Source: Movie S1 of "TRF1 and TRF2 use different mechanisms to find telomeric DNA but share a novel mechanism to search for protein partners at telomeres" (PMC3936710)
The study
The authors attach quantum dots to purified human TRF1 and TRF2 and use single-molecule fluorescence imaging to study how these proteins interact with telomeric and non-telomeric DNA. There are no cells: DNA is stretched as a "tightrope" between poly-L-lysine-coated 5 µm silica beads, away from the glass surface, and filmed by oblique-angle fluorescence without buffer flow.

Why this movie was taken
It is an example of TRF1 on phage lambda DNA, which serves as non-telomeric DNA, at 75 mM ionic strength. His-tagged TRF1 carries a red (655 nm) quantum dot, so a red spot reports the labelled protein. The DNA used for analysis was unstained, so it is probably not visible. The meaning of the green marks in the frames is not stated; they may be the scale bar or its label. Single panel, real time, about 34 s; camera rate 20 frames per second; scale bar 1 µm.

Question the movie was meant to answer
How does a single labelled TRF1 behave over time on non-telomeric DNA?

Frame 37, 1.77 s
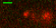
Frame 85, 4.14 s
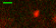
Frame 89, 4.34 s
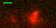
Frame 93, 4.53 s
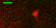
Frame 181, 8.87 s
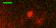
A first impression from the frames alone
TRF1 seems to move less across dark gaps than its own diffusion predicts, and blinks fall in its quiet spells. The notes use the close return after each blink as proof of identity but do not ask whether it is too close. Returns are within about 0.02-0.03 µm near 10.54, 31.04, 31.3 and 32.3 s, about 0.05 µm near 26.41 s, and under or about 0.1 µm near 1.1-1.3, 20.6-20.9 and 26.90 s. A walk at 0.07 µm²/s should typically move about 0.12 µm in 0.1 s and about 0.24 µm in 0.4 s. Several blinks or dimmings also sit inside slow spells (5.03, 23.70, 26.41, 26.90, 31.04, 31.3, 32.3 s). Inference: a closer TRF1-DNA contact could both slow the complex and change the dot's surroundings enough to favour its dark state, so blinking might report a brief hold. The alternatives are chance, rounded distances and few events. The 0.39 s gap, with a shift of about 0.35 µm, is a clear exception.

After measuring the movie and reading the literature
No firm link between blinks and TRF1 pauses
When the glowing tag on one DNA-sliding TRF1 protein goes dark, the protein reappears very close to where it vanished in 6 of 10 blinks, but so few events are compatible with chance, the pattern has no firm repeat in the other movies, and only 5 of 10 blinks fall in slow spells.

The decisive tests could not be run: there is one TRF1 molecule, ten dark gaps, half of the file's frames, and no second label on a moving complex.

The first reader noticed that TRF1 sliding on lambda DNA often reappears almost where it vanished when its quantum dot blinks, and suggested that a blink might report a brief hold. I tracked the dot in every available frame. It is a near-ideal one-dimensional walker: D about 0.058 µm²/s, MSD close to linear. The paper's mean for this condition is 0.075 ± 0.012.

The small returns are real: 6 of 10 dark gaps end within 0.06 µm of their start. But a walker's likeliest displacement is near zero, and 27% of lit windows of the same 0.2 s are as small. Against matched lit windows the ten gaps rank at a mean percentile of 0.352 (p=0.053), with p from 0.05 to 0.41 as the dark cut-off changes.

Some results lean the other way. The eight one-frame gaps alone average 0.286 (p=0.019; 6 of 8 in the lowest quarter, p=0.005), a choice made after seeing the data. Eight sets of artificial one-frame erasures averaged 0.29 to 0.65, so 0.286 is just below the lowest. A circular shift gives p=0.012 for the median but 0.158 for the mean.

The second claim, that blinks sit in quiet spells, is not confirmed: 5 of 10 fall in the slower half. The gap at 31.04 s is at the 82nd mobility percentile, 5.03 s at the 67th, and 23.70 s is not a blink. Motion is not detectably slower before or after blinks, and brightness does not track displacement.

Other movies give no firm repeat. TRF2 in S2 leans low at one cut-off (8 gaps, p=0.023) but not the next, and its blinks sit in lower mobility over one of three window sizes. In S4 the red dot leans low and the green does not. One-frame gaps without S1 give p=0.06 to 0.40. One two-colour spot in S5 moves equally when red is dark or lit, but is almost static.

I conclude that blinking independent of motion, with a lucky run of small steps, is likeliest (about 80%). A hold in every blink is excluded by the 0.35 µm gap at 0.39 s. A hold in some blinks is not: power for a hold confined to the dark interval was 38%. The paper infers TRF1 pausing from alpha and treats blinking only as a lifetime control. Environment-dependent blinking is known in principle; the mechanism proposed here is untested.

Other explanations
1. Some blinks coincide with brief holds through closer DNA contact (about 8%). For: 6 of 8 one-frame gaps at or below the 25th percentile (p=0.005, post hoc), S2 and S4 red lean the same way. Against: the 0.353 µm gap; no slowing before (p=0.18-0.65) or after (p=0.25-0.43) the blinks; S4 green and S3 show none.
2. The comparison was wrong (about 7% as the sole cause, surely part). The quoted 0.12 µm is an rms over 0.1 s; a one-frame gap spans 0.197 s, and typical means median. Correcting this removes the need for an explanation of single returns, but percentiles remain low on average.
3. Tracking or file artefact (about 3%). Against: erasure control pooled mean 0.470, largest end-point shift 0.029 µm, background correlation 0.02, even sub-pixel positions.
4. A site on the DNA alters the dot (about 2%). Five of ten gaps lie at 26-33 s, but lit windows there move normally (66 windows, 0.109 vs 0.106 µm). Untested by sequence.

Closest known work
Nearest: PMC3936710 (source; opened in part). Same movie; reports TRF1 pausing at 75 mM from alpha and uses blinking only as a lifetime control. Left as new would be a link of blinks to pauses, which these data do not support.
PMC7069974 (opened in part): QD-labelled XPA on tightropes alternates motion and pauses (<130 nm). Same assay; no blinking in the passages returned.
PMC3497283 (opened in part): review; in the charging model QD blinking depends on the surroundings. Makes the mechanism possible; no protein motion on DNA in the passages returned.
PMC5940692 (abstract only): QD motion combined with brightness in cells; not blink gaps on DNA.

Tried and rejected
Dark cut-offs 30-130 and relative 0.2-0.5; lit windows global and within ±2 s; circular shift and random placement; mobility before and after blinks; brightness against displacement; erasure control (8 sets); power simulation; duplicate frames, compression carry-over and pixel locking (none found); mobile spots in S2, S3, S4; two-colour spots in S5 (1 of 2 spots, red dot only, had enough dark frames). The S3 red track is poorly separated from background and scale bar; the S4 micron scale was read by eye, which does not affect percentiles.

